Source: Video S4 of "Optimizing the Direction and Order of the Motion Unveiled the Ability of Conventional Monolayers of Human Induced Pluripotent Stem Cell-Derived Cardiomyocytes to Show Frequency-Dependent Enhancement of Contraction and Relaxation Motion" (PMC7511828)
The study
The authors grow dense monolayers of human iPSC-derived cardiomyocytes (iCell Cardiomyocytes 2) on a probe with 64 microelectrodes. They record field potentials and cell motion together, and test the effects of pacing site, pacing rate, oxygen supply and isoproterenol.

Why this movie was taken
It shows a sheet paced through a pair of neighbouring electrodes at a site called Edge, away from the maximum relaxation region (MRR) defined during spontaneous beating. Companion movies show spontaneous beating and pacing at MRR. It is a phase-contrast view with a heat map of motion speed calculated from motion vectors; there is no fluorescent marker. The colour scale is not given (blue is presumably slow, green and warmer colours faster). Images were acquired at 150 frames per second; the field is probably the stated 1,365 × 1,365 µm observation area. The matching figure uses 1 Hz pacing under 95% O2 + 5% CO2; that this applies to the movie, and the playback speed, are not stated. No clock or scale bar is visible.

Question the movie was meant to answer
When the sheet is paced at Edge, where and when does motion appear during a beat, and how is its speed distributed?

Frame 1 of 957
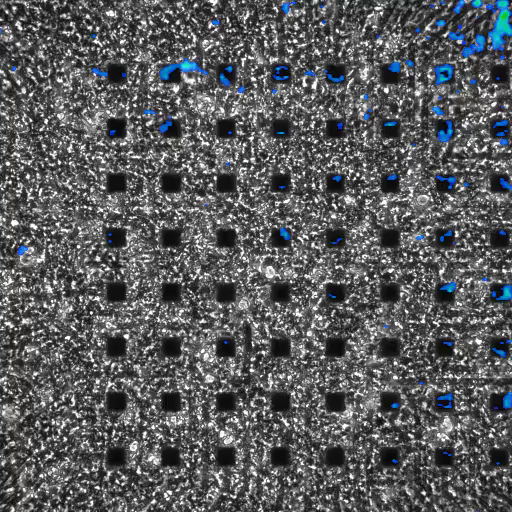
The sheet is a confluent layer of human iPSC-derived cardiomyocytes grown over an 8 × 8 grid of opaque microelectrodes, the dark squares. The fine phase-contrast grain is dense cytoplasm and cell borders, and it gives the motion analysis a texture to track. In such cells generally, an action potential passes through gap junctions from cell to cell. It opens L-type calcium channels, calcium released from the sarcoplasmic reticulum lets myosin pull on actin, and SERCA and the sodium-calcium exchanger then clear the calcium so the cells relax. Because the cells are mechanically joined and anchored, local shortening stretches neighbours, so speed maps tissue displacement rather than force or voltage. Pacing at Edge, away from the MRR, tests whether the motion pattern follows the site of excitation or properties built into the sheet.

Most of the sheet is now nearly still, probably between beats or at a turning point where speed is low. Cells just beyond one corner of the array form the only sizeable moving patch, with weaker motion scattered nearby. Whether this is early contraction, late relaxation or passive pull cannot be told from one frame. Signals on the electrodes themselves are doubtful, since opaque metal hides the cells' texture.

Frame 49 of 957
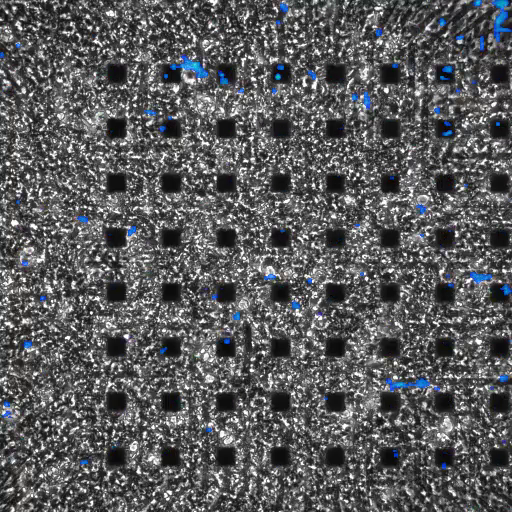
The sheet passes through a quiet phase, probably diastole. Motion in the corner cells is nearly gone by frame 17, and the layer stays almost still through frame 41. In frame 1 the joined tissue between electrodes hardly took part, so those isolated signals need not be the tail of a beat; a slight shared shift or poor tracking is as likely as late relaxation. In resting cardiomyocytes generally, cytosolic calcium is low, few cross-bridges pull, and the cells sit near their relaxed length until the next action potential. A pause at peak shortening would also look still, so speed alone cannot settle this.

By frame 49 weak motion has returned in the corner and beside an electrode in the nearest row of the array, both places that moved in frame 1. The second site lies at a bright, rounded body, perhaps a loosely attached cell. Their recurrence suggests locally compliant or loosely held material, or poor tracking there, and no front spreads from them, so neither can be called the pacing site. The isolated specks elsewhere are probably tracking noise. The speed map barely changes between some sampled frames, so timing is coarse.

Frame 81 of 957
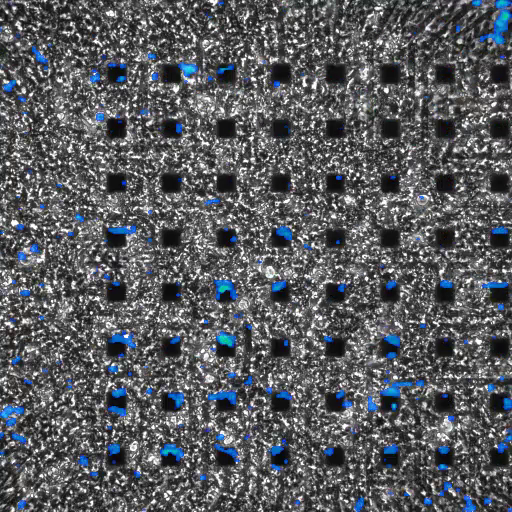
The sheet is leaving its quiet phase. Weak motion spreads through the half of the array farthest from the row with the recurrent patch, while the tissue between electrodes stays mostly below the display threshold. This could be the start of a paced contraction, as calcium release begins to recruit cross-bridges, but slow late relaxation or drift would look similar because speed carries no sign.

The change comes in two steps. By frame 65 the corner cells and the patch beside the nearest-row electrode quicken, and by frame 81 that patch has slowed while many electrodes in the far rows gain signal, mostly along the same edge. Such alignment probably means a small shared displacement of cells past fixed, opaque metal, where tracking is unreliable, so the faster spots there are not proof of stronger contraction. The order hints at motion shifting across the sheet, but no continuous front links the two regions, so the paced site remains unidentified. The map appears to refresh only about every 16 frames, which limits timing.

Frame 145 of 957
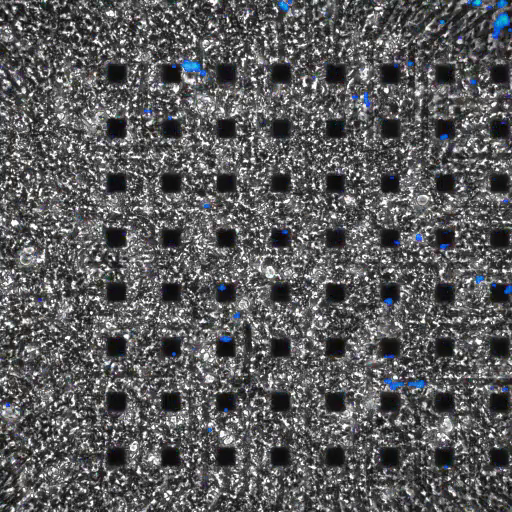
The sheet is still at or near rest, and no contraction has developed. The weak motion in the far half of the array persists to frame 92 but has almost gone by frame 102, so my suggestion that frame 81 began a paced contraction now looks wrong. A contraction driven by calcium release should build and recruit the tissue between electrodes, which stays mostly still.

A second weak episode, at frames 113 to 124, favours the recurrent corner cells, the nearest row and the adjoining side column, then fades by frame 134. Such brief, alternating episodes are probably tiny whole-sheet shifts, vibration or tracking noise rather than a travelling wave. The corner cells and the patch by the nearest-row electrode keep reappearing, consistent with compliant tissue, though locally poor tracking would recur too.

The companion movie of the same site without the map (Video S6) appears to contain at least two distinct images per map refresh. At 150 images per second, about 0.12 s or more would then have passed, so this long stillness could still be a short slice of diastole.

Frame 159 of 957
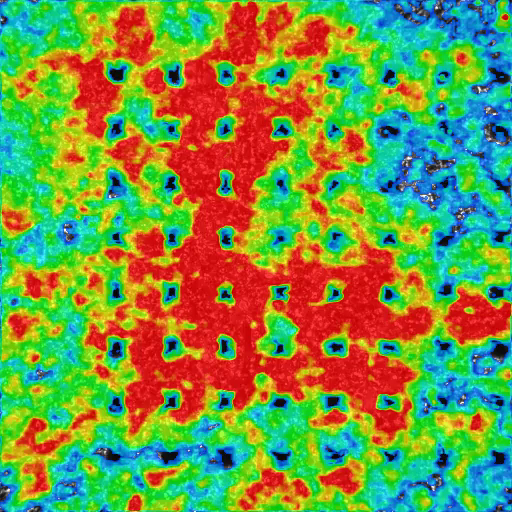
The sheet is now contracting almost as a whole, probably in response to the paced action potential. Between frames 145 and 159 the tissue between electrodes goes from nearly still to moving almost everywhere, the broad recruitment missing from the earlier weak episodes. An abrupt rise after rest fits calcium-triggered shortening, although unsigned speed cannot confirm it.

No front is caught. In comparable monolayers, conduction at roughly 10-20 cm/s would cross this field in about 7-14 ms, only one or two acquired images, so near-simultaneous onset does not exclude spread from Edge.

Speed is uneven: a connected interior band is at the top of the scale, while one side of the array lags. Those slower cells may be firmly anchored, pulled equally from opposite sides, or activated later. The fast band therefore need not mark the paced site. The corner cells are among the slow ones, which weakens my compliant-tissue reading and favours poor tracking there.

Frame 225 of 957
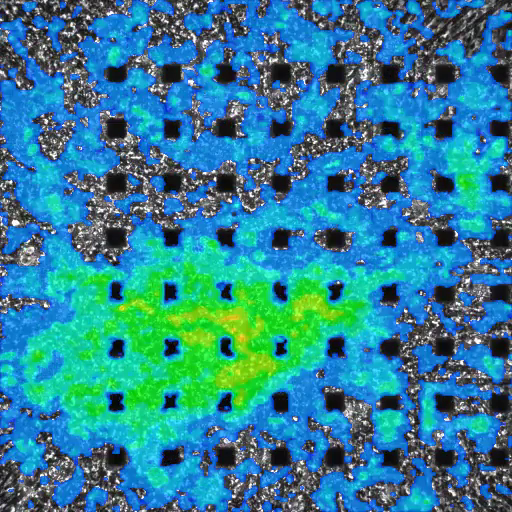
The sheet is still shortening, but its first fast phase has ended and slower motion has gathered in one region. By frame 181 much of the fast interior band has slowed almost to rest, while cells in the nearest rows and toward the lagging side keep moving fast, perhaps through later activation or uneven mechanical load.

By frame 192 cells in the half where the fast band was broadest move again, more slowly but more coherently. That motion narrows to a large interior patch by frame 214 and weakens somewhat by frame 225. Speed carries no sign here, but in the companion movie of Edge pacing without the map (Video S6), tissue in this half is still being drawn inward, toward the nearest rows, at the matching stage, and the sheet's displacement is still growing. The two phases therefore look like a rapid start followed by slower shortening, as calcium stays high and cross-bridges keep cycling against stretched neighbours and anchorage. Why the far half shortens late is a guess: later activation, slower force development or a pull from cells already shortened would all fit.

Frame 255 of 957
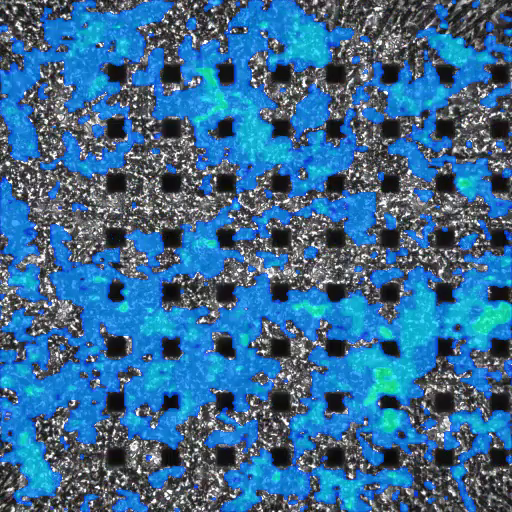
The sheet is approaching peak shortening, so its speed falls as contractile force comes into balance with the stretch of attachments and neighbouring cells. The large interior patch, the fastest tissue at frame 225, loses its highest speeds by frame 240. By frame 255 it has broken into weak, scattered motion, and only about half of the field still moves. It fades largely in place, with no visible front. A drawn-out decay of recoil would look the same in speed, but at the matching stage of the companion movie (Video S6) the tissue sits at its greatest displacement and has not started back.

The sheet does not settle evenly. Cells between the electrodes on the side beyond the patch's tip are slow or still through frame 240, then gain modest speed by frame 255. They may be among the first to turn toward relaxation, or may be drawn along as tension redistributes. Cells flanking one electrode there keep moving throughout, though tracking beside opaque metal is doubtful.

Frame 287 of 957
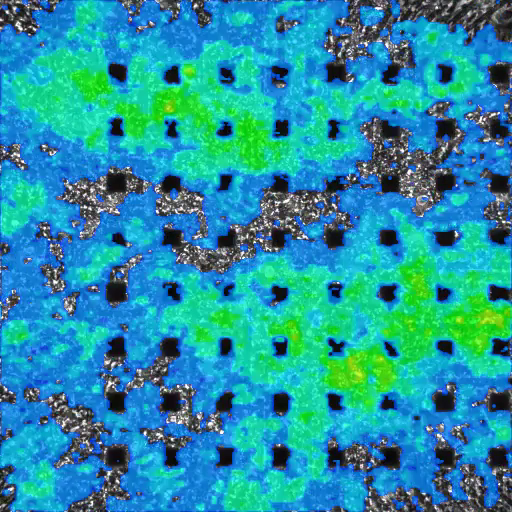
The sheet is now beginning its main relaxation, probably as falling calcium lets cross-bridges detach and stretched attachments pull cells back. Motion builds by frame 276 in two separate regions, then by frame 287 covers most of the sheet. Cells in one interior region that were slowing at frame 255 almost stop at 276 and move again at 287, as expected at peak shortening, when speed passes through zero before reversing. In the companion movie of Edge pacing (Video S6), displacement falls from its maximum at the matching stage, which supports this order. A new paced beat is unlikely, since the sheet never rests as a whole and the rise is more gradual than before frame 159.

The turnaround is staggered: cells toward one side of the array quicken while that interior region is still. Two faster bands flank a slower strip. In the companion, tissue on the two sides of the strip moves back in opposite directions, away from it, so the strip behaves as a near-stationary line between recoiling halves.

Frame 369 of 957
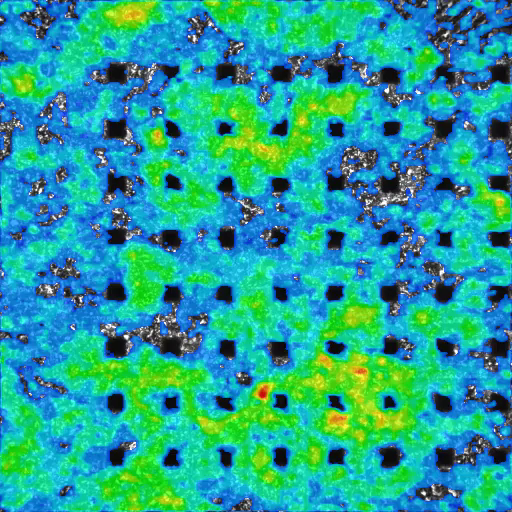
The sheet passes through its fastest relaxation and begins to slow. Cells in the two bands that flank the slow strip speed up in place, and by frames 328-342 much of the larger band is at the top of the scale, hiding its true peak. No front links the bands, so this looks like regional recoil, as falling calcium frees cross-bridges and stretched attachments pull tissue back. In the companion spontaneous movie (Video S2), relaxation is fastest in largely the same tissue, so the larger band is probably the MRR, still relaxing fastest although the sheet is paced elsewhere.

The strip stays slow to frame 342, while the tissue on either side moves away from it.

By frame 355 the band's side nearest the strip has slowed, while cells farther from it keep moving. By frame 369 speed has dropped and modest motion is scattered across the sheet. This is probably a second turning point rather than rest: at the matching stage of the companion Edge movie (Video S6), cells pass their resting positions around the speed peak and end up displaced the opposite way. Tissue still shortened outside the field may be pulling it open, which is a guess.

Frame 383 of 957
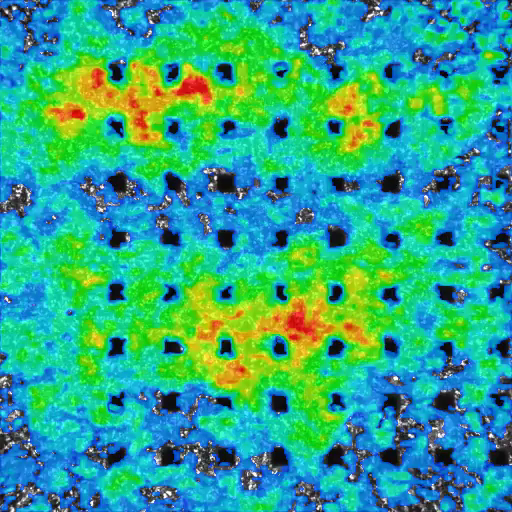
The sheet has picked up speed again, which makes frame 369 a turning point rather than the end of relaxation. By frame 383 cells regroup into two fast bands separated by a slow strip, while tissue in the outer rows beyond one band, moving modestly at 369, is nearly still in places.

The layout recalls the earlier two bands, but the direction has probably reversed. In the companion movie of Edge pacing (Video S6), relaxing cells overshoot their resting positions, and at this stage they start back, the two sides now closing on the strip instead of leaving it. Anchorage and mechanical coupling would explain why the same strip stays slow in both directions. The overshoot cannot be simple momentum, since viscous and elastic forces dominate at this scale. More likely, tissue in the field relaxed before cells around it and was stretched by them, and it returns as those neighbours relax too; activation and calcium are not recorded, so this is a guess. A new paced beat seems unlikely, because the sheet never rested as a whole.

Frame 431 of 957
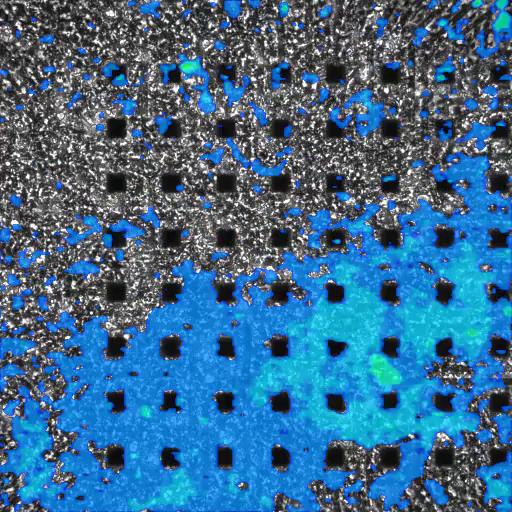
The sheet is finishing its return from overshoot: one half is almost at rest while cells in the other half still creep back. From frame 383 to 399 the fastest motion shifts within both bands, toward tissue outside the array in one and toward a side column in the other, while the strip between them stays slow. The map is unchanged at frame 415. Speed then drops across the sheet by frame 423, and by frame 431 the first band and strip are nearly still, leaving slow, smooth motion where the second band was. At the matching stages of the companion movie (Video S6), displacement shrinks steadily toward the resting position, so this is settling and not a second contraction.

Low calcium and few attached cross-bridges would let cells settle as the remaining tension evens out. The lingering half may have activated later, relax more slowly, or carry more residual load. It also held the late-moving patch during shortening, consistent with a regional lag through the whole beat.

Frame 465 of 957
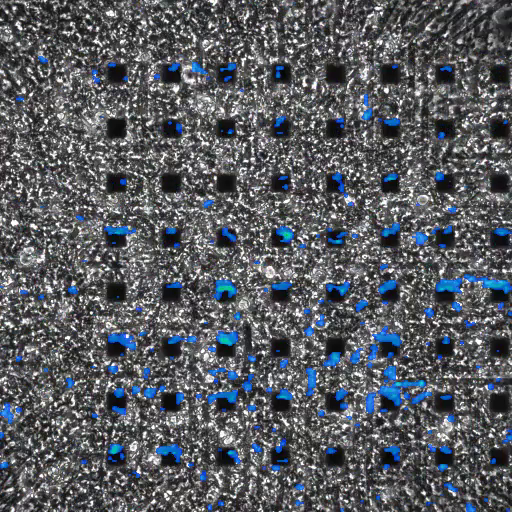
The sheet has come almost to rest, probably entering diastole as the last cross-bridges detach and the tension left by the overshoot evens out. Cells in the lingering half lose their faster patches by frame 448, and the moving area shrinks and breaks up in place. The map looks the same at frame 459, then by frame 465 the tissue between electrodes is nearly still everywhere. The sheet has not been this quiet since before the onset at frames 145-159, so the interval since then probably spans one paced beat: shortening, relaxation past the resting position, and return.

The late motion fades without a travelling front, as expected for slow viscoelastic recoil or a regional lag in calcium removal; speed cannot separate them. Remaining signals along a shared electrode edge resemble frame 81 and probably reflect a tiny sheet shift or tracking error at opaque metal.

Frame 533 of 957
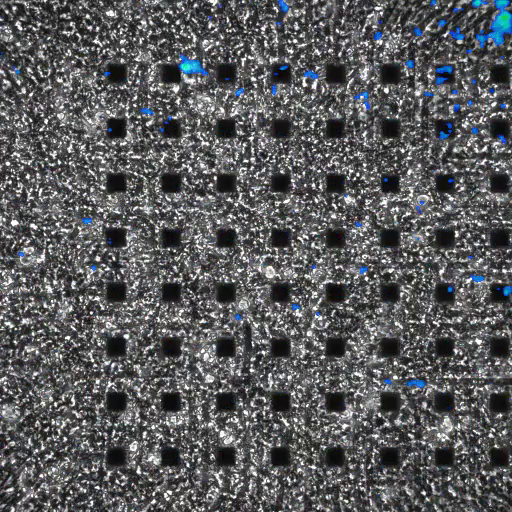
The sheet is now in sustained diastole: with calcium presumably low and few cross-bridges pulling, cells stay near resting length until the next paced action potential. The weak movement left at frame 465 has gone by frame 488, and the tissue between electrodes is almost motionless at frames 499 and 510. A pause at peak shortening is unlikely to last this long without recoil, so the beat is over. Signals along the electrode edges vanish too, so they were probably tiny sheet displacements or transient tracking errors rather than constant noise at the metal.

Motion by frame 533 is concentrated in the corner cells and the patch by the nearest-row electrode. These distant sites appear at 488, fade, then return together at 522-533 while the tissue between them stays mostly still. That synchrony suggests a slight shared shift, vibration or poor tracking rather than local contraction, and further weakens my compliant-tissue reading. No new beat has begun.

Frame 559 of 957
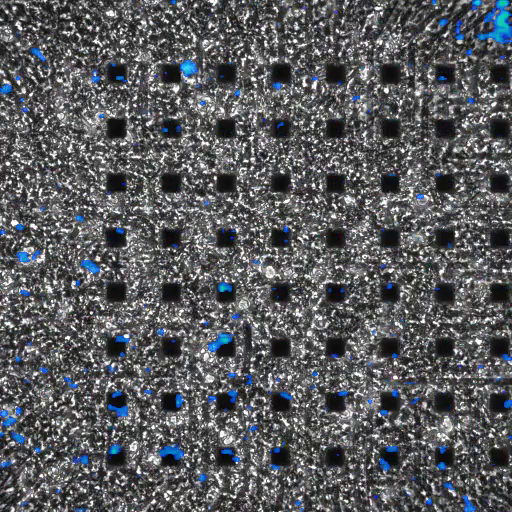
The sheet remains in diastole, its cells presumably waiting at low calcium with few cross-bridges attached, and no paced contraction has begun. A single map update by frame 546 brings weak motion to the far rows of the array and to the cells outside the neighbouring side column. Most tissue between electrodes stays still, and the map then looks unchanged to frame 559, so this is one measurement rather than sustained movement.

The new signals sit largely on electrode edges, where opaque metal makes tracking doubtful. Calcium-triggered shortening should recruit the joined cells between them, as it did by frame 159. A tiny shared shift, vibration or tracking error is therefore more likely. The corner cells and the patch by the nearest-row electrode still move, though the patch has shrunk.

The order, these two sites first and the far rows next, repeats frames 65-81. That could be coincidence or a subtle drift late in diastole; with no continuous front, it does not locate Edge.

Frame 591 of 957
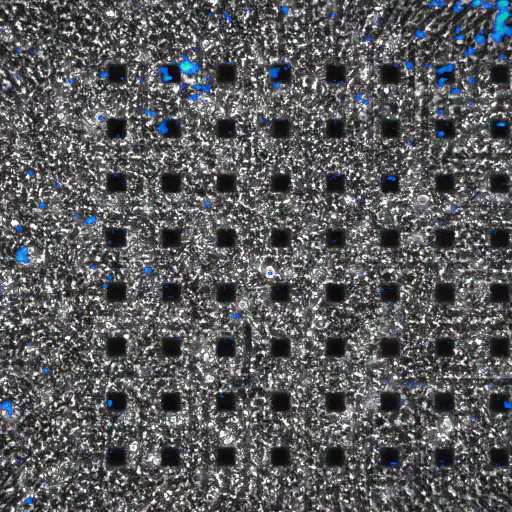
The sheet is still in diastole: its cells presumably wait at low calcium with few attached cross-bridges, because the joined tissue between electrodes stays nearly still and no paced contraction follows. Weak motion does change place. It extends from the far rows into the middle rows by frame 564, while the corner cells fall quiet, then shifts mostly to the corner and nearest rows by frame 575. After frame 586 it shrinks to weak remnants, mainly at the corner and the nearest-row patch.

This sequence resembles frames 65-134, about 480 frames earlier, so coincidence now seems less likely than I allowed. It could be slight end-diastolic drift locked to the beat, periodic vibration, a scanning artifact or repeated footage. An action potential front is unlikely: the motion clings to electrode edges and leaves no shortening behind it. If the pattern is locked to the beat, contraction should return near frames 625-640.

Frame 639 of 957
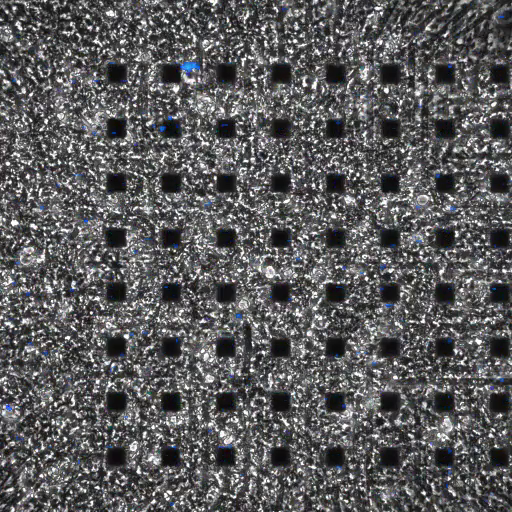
The sheet is still in diastole and, with no paced contraction by frame 639, its cells presumably remain at low calcium with few attached cross-bridges. The contraction I expected near frames 625-640 has not appeared, so the 480-frame repeat I proposed now looks wrong or at least too short.

The corner and nearest-row signals hold unchanged to frame 607. By frame 615 the corner cells are quiet and weak motion sits on electrodes in the middle and far rows, mostly along their edges facing the nearest row. It persists to frame 631, then vanishes by frame 639 except at the nearest-row patch. The joined tissue between electrodes stays nearly still throughout, so this is not calcium-triggered shortening spreading from Edge.

Far-row signals have now come twice within one diastole (frames 546-559 and 615-631). That weakens a once-per-beat end-diastolic drift and favours recurring small vibration or tracking error at the metal.

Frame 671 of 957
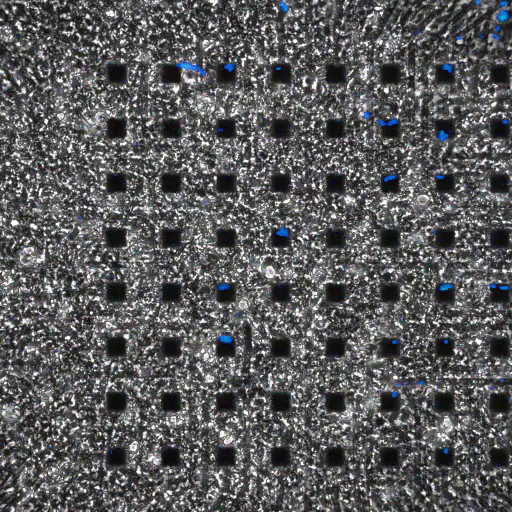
The sheet is still in diastole, its cells presumably at low calcium with few cross-bridges attached and waiting for the next paced action potential. At least 512 movie frames have now passed since the onset before frame 159 without a second contraction, and the joined tissue between electrodes remains nearly still.

To frame 650 only the nearest-row patch moves appreciably. By frame 660 it has shrunk and a few far-row electrodes gain weak signal; by frame 671 signals dot electrodes across much of the array, mostly along edges facing the nearest row, and the corner cells and patch move again. This is the third far-row episode in one diastole, and it reaches the corner last, opposite to frames 65-81, so the order I noted there was probably not a drift locked to the beat. A shared alignment without shortening between electrodes fits tiny displacements, vibration or tracking error at opaque metal; very early contraction would have to recruit the whole layer soon.

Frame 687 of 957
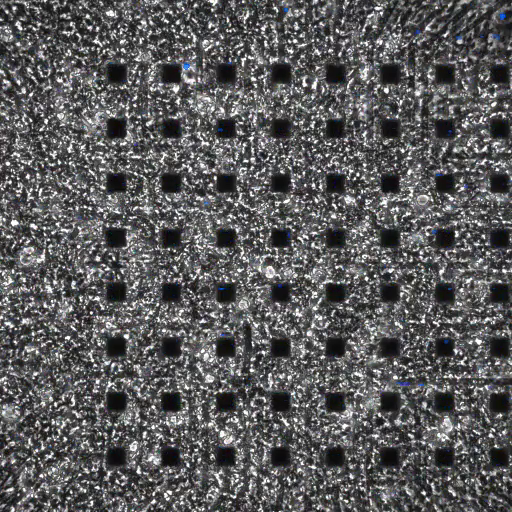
The sheet is still in diastole, its cells presumably at low calcium with few cross-bridges attached. The scattered signals of frame 671 hold unchanged to frame 676, then nearly all vanish by frame 687, with only specks left at the corner, the nearest-row patch and a few electrode edges. The joined tissue between electrodes never takes part, so this was not the early contraction I left open. Signals that appear and disappear across many electrodes together, leaving no shortening, again fit a tiny shared displacement, vibration or tracking error.

The main movement filled about 19 map refreshes of roughly 16 movie frames each. With at least two acquired images per refresh, as the companion movie (Video S6) suggests, it lasted about 0.25 s or more at 150 images per second. In that companion, beats recur about every 29 refreshes, yet 33 have passed here since onset. The two recordings may therefore differ in pacing rate or in how they were cut, and the missing second beat need not mean failed pacing.

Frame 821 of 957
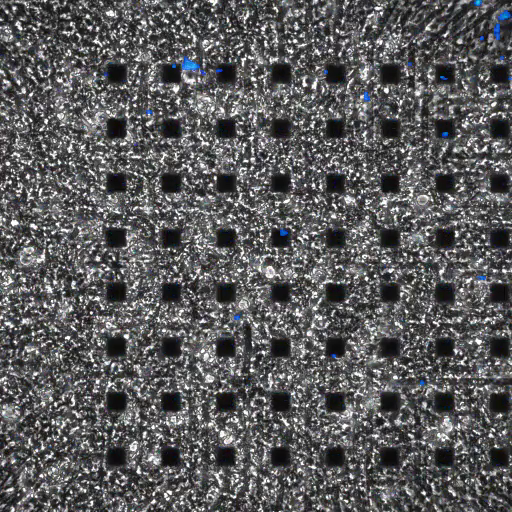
The sheet stays in diastole through frame 821, its cells presumably holding low calcium with few cross-bridges attached. The joined tissue between electrodes shows only isolated specks, and no second contraction has come in the roughly 660 movie frames since the onset before frame 159. Nor is there a visible aftercontraction, the brief extra shortening that calcium-overloaded cardiomyocytes can produce.

The corner cells and the nearest-row patch are silent at frame 709, strengthen together at 732, weaken by 754, strengthen again at 776, and mostly fade by 799 before a weaker return. Local calcium release would not readily synchronise two distant sites while the coupled cells between them stay still, so a small shared vibration or tracking error remains more likely. Sampling is too sparse to give a period.

About 41 map refreshes have now passed since onset. That is still compatible with 1 Hz pacing if each refresh spans less than about 24 ms, or fewer than about 3.6 images at 150 per second; otherwise the beat interval here was longer than 1 s.

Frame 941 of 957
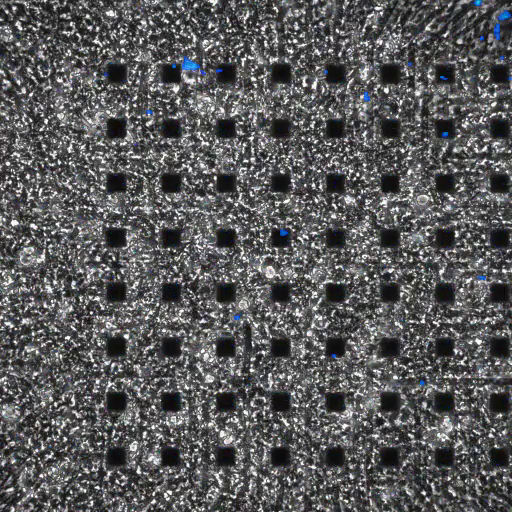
The sheet shows no further change: every weak signal, at the corner, the nearest-row patch and the electrode edges, is the same at frames 821, 841 and 941. Even the small flicker of earlier diastole has stopped, and the map previously refreshed about every 16 frames, so this is probably a held final image. These 120 frames therefore should not be counted as additional rest, and they say nothing about whether the next paced beat came.

The movie thus shows one probable paced beat. The joined cells began moving almost everywhere between frames 145 and 159 and slowed toward peak shortening near 255-273. They relaxed fastest at about 321-342, in two bands beside a slow strip, and probably passed their resting positions there. They turned near 369 and returned to rest by about frame 465. The directions come from the companion movie of the same site (Video S6), not from this map. The stable strip suggests anchorage and mechanical coupling shape where tissue moves, but with no resolved front, Edge cannot be located.

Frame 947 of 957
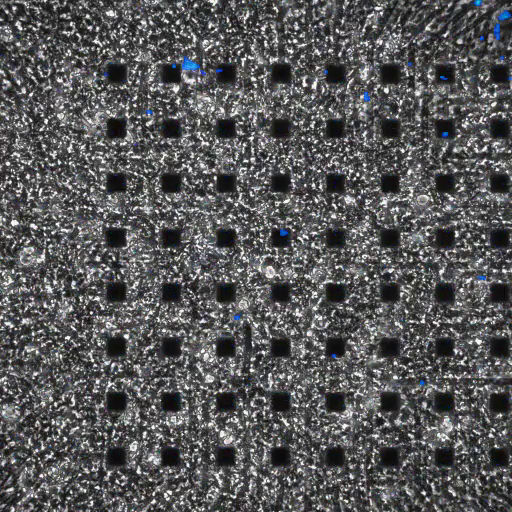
The sheet shows no change from frame 941 to 947: the cells' phase texture and every weak speed signal, at the corner, the nearest-row patch and the few electrode edges, stay where they were. These six frames are shorter than the usual 16-frame map refresh, so alone they could not show a held image. Following the unchanged maps at 821, 841 and 941, though, they fit the held final image I proposed.

The last living state on record is therefore still the diastole seen up to about frame 821, with calcium presumably low and few cross-bridges attached in the joined cells. Nothing here tests whether the next paced action potential arrived, or adds to where Edge lies.

